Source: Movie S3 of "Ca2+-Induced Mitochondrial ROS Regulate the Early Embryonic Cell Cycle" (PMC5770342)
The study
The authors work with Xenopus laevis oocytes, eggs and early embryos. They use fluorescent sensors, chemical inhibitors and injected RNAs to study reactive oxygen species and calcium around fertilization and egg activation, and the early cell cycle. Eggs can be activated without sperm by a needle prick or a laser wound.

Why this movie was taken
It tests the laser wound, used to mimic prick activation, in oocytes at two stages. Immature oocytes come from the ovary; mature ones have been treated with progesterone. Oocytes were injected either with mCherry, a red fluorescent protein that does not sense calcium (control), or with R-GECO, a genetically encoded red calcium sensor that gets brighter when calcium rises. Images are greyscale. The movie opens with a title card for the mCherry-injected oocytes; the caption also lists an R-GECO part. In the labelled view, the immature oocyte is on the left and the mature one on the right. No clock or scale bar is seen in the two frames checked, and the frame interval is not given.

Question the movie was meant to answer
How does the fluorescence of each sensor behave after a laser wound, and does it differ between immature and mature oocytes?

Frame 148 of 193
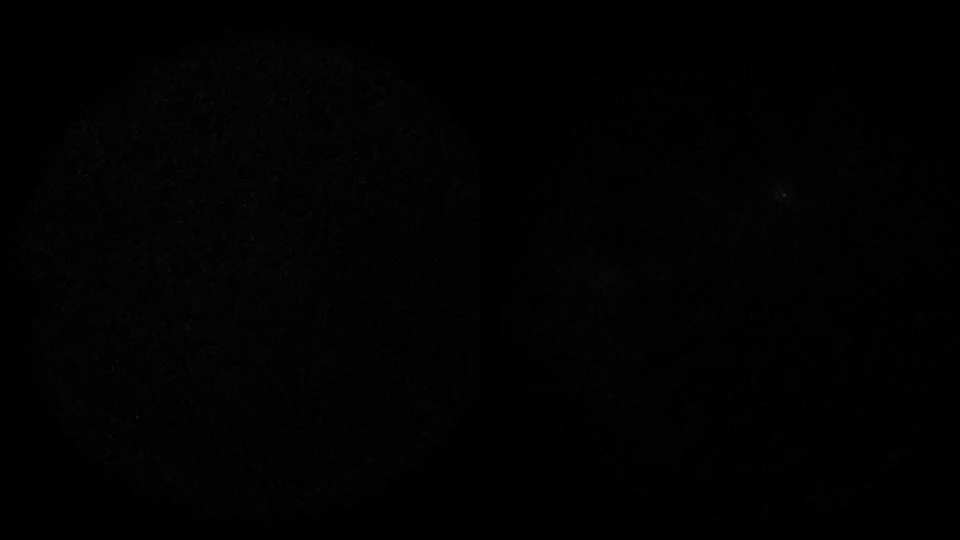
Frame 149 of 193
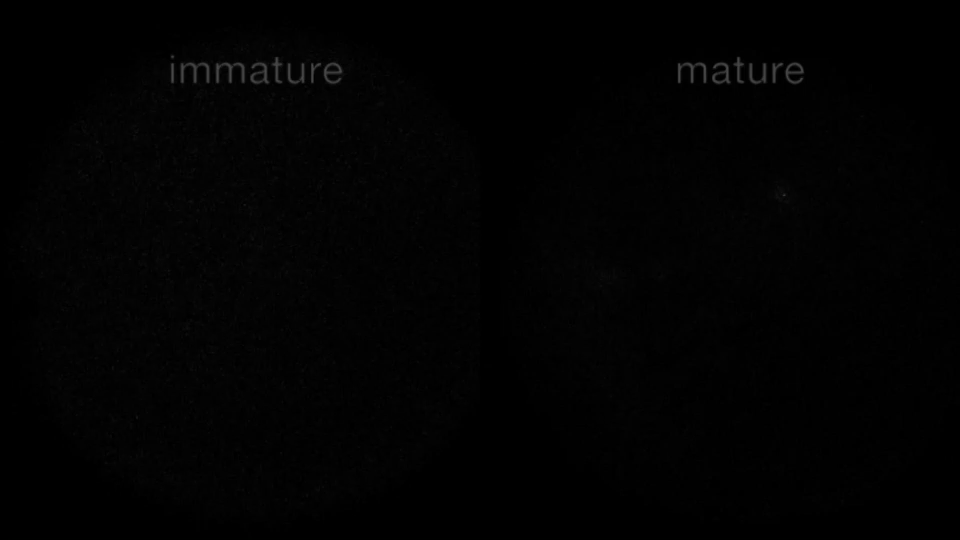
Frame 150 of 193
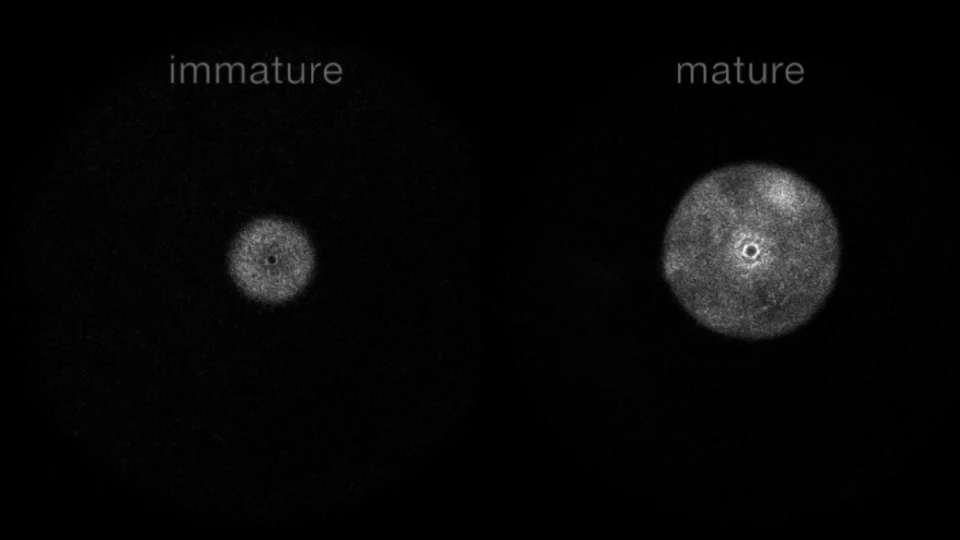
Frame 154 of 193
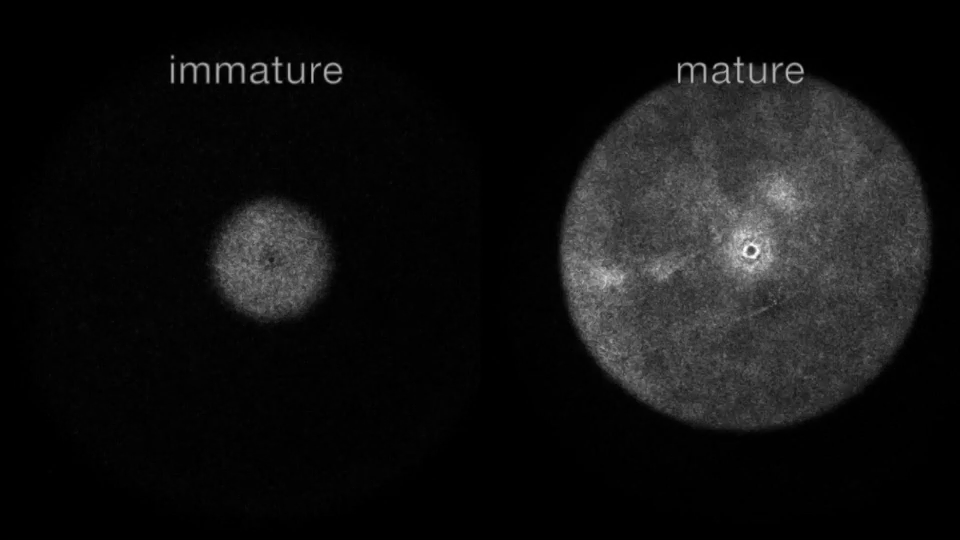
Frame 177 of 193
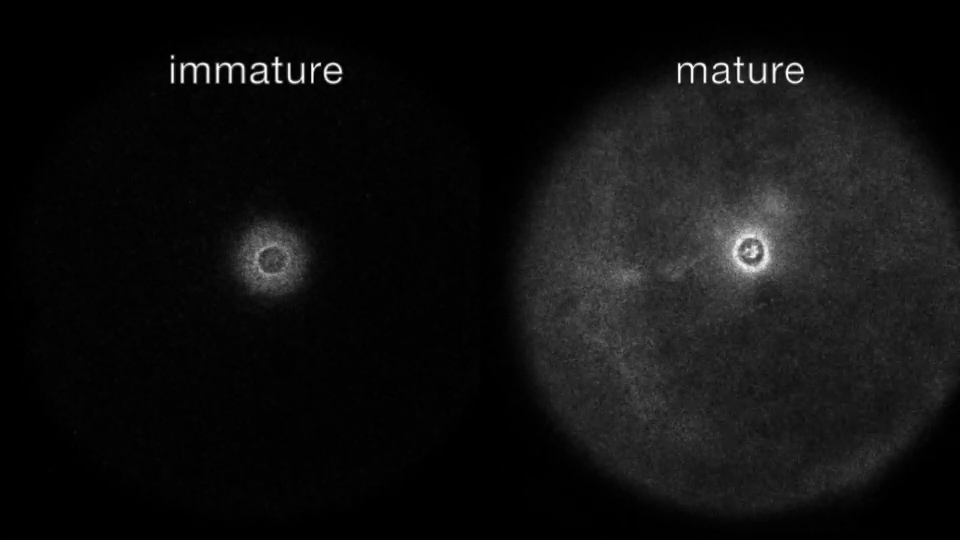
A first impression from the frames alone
Calcium disc expands as a flat, fairly sharp-edged territory, stalls, softens and then collapses from its margin inward. Seen: the disc is about a fifth of the cell's diameter at 150 and nearly a third by about 157. It stalls, its edge blurs by 162, and it shrinks quickly until about 172. Simple spread from a brief leak should give a gradient that fades while still widening. A plateau with an edge that later retreats suggests threshold behaviour. Inference: an aborted local relay through less sensitive IP3 receptors, or entry that saturates the sensor until pumps win. The immature cell may therefore start a wave and fail to sustain it, rather than lack one.

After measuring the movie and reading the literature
Wounded immature frog oocyte shows brief calcium patch
After a laser wound, the one filmed immature frog oocyte carrying a calcium sensor shows a flat calcium patch that grows, stops, blurs and shrinks back; a leak, diffusion, sensor saturation and removal are enough to reproduce it, but a short failed wave fits equally well.

The cause is untested: no wounded immature oocyte here was given a drug, a different medium or a weaker sensor, and only one was filmed. Model fits do not choose between a passive leak and a short failed relay.

What is seen is solid for that one cell. A laser wound lets calcium in; in the mature oocyte a wave then crosses the whole cell. In the immature oocyte a bright disc grows around the wound, stops, blurs and shrinks. Images are shown twice, giving 22 time points. The half-height radius runs 40, 49, 55, 57, 57, 54, 49, 43, 40 px, with a plateau steady at 85-88 levels and no clipping. A fixed low threshold also goes out from 47 to 74 px and back to 52 px. Softening begins at once, not only after the stall. The immature mCherry control has no disc.

The first reader argued that simple spread should fade while still widening. That does not hold for a sensor that saturates: as a short calcium pulse dilutes and is removed, the contour at the sensor's threshold moves out, stops and returns. A passive model with these elements reproduces the whole course (R2 0.993), better still if the pulse ends after about two time points (squared error 5408, or 5149 with a fading leak). The basic version fails on three of three mature waves, which advance steadily.

Against my reading, adding a relay that stops 30-50 px from the wound improves the basic passive model just as much (5175-5514), although one reaching the observed 57 px limit does worse (6841). An earlier fit had suggested that the relay collapses into a wider wound source; a direct test showed otherwise. So entry, saturation and removal is sufficient and simplest, at about 60%, and a short relay remains at about 30%.

Two of two wave-blocked mature oocytes, in calcium-free medium or with an IP3 phosphatase, also show wound discs whose bright cores do not widen in the same way. This favours some role for external calcium or IP3, but maturity and wound size also differ.

The paper says a similar wave was not detected in immature oocytes, fair for a global wave; I found no account of the local rise in the text, Figs 1-4 or supplements searched. Calcium rise around frog oocyte wounds is known, as are abortive IP3 waves. What is left is one time course and a caution: 'no wave' is not 'no calcium', and this disc's shape alone does not show a threshold relay.

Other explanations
1) Short aborted relay through IP3 receptors or calcium-induced release, with or without influx, about 30%. For: against the basic passive model (squared error 10926) adding release out to 30-50 px cuts it to 5175-5514, equal to the best passive models (5149-5408). Wave-blocked mature cells do not expand like this (half-height 19 to 16 px in EGTA, 24-29 px early in Inpp5a, against 39 to 57 px). Abortive IP3 waves are described in Xenopus oocytes (PMC4300085). Against: it is not needed; a relay reaching the observed limit, 57 px, fits worse (6841); the fitted speed, 10-12 px per time point, is far below the mature waves' 29-51 px. The EGTA and Inpp5a cells differ in maturity, wound and medium. 2) Direct laser or heat release from stores as main source, about 7%: a disc appears even in EGTA medium, but it shrinks from the first image. 3) Focus, drift, bleaching or display artefact, about 3%: plateau unclipped, edge moves both ways at fixed threshold, no disc in mCherry.

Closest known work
Nearest: PMC10918254 (opened), which says wounding frog oocytes and early embryos raises calcium in a ring-like region at the wound, citing Clark 2009 and Davenport 2016 (not opened). Same: local wound calcium in frog oocytes. Left as new: only the expand, stall, soften and retreat time course in one immature oocyte, and that it can be passive. PMC4300085 (opened): abortive against propagating IP3 waves, cites abortive waves in Xenopus oocytes with caged IP3; model, no wound. PMC6684793 (opened): IP3-evoked signals in immature and mature oocytes with different removal; no wound. PMC6028574 (opened): plasma membrane calcium pump at the surface in immature oocytes, internalised during maturation; compatible with fast clearance, not tested here. PMC3227640 (abstract only): IP3-receptor sensitisation at maturation. PMC13738708 (opening only): wound calcium front that slows and stops, but across many endothelial cells.

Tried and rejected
My own first reading, that the relay fit collapsing to its 20 px bound meant a wider passive source, was wrong: widening the source to 16 or 20 px changes nothing (squared error 10927, 10932), and relays forced to 30-50 px fit as well as or better than that fit; some relay fits in a check had stuck at zero release. Saturable pumping beyond a decaying leak adds little. Hill 1, 1.6, 2.06 and 2D or 3D all give R2 above 0.99 and cannot be told apart. EGTA and Inpp5a fit parameters are not used. No stochastic relay was tested. More immature R-GECO oocytes were sought in 5 movies and not found. Literature search covers titles and abstracts of open papers only.

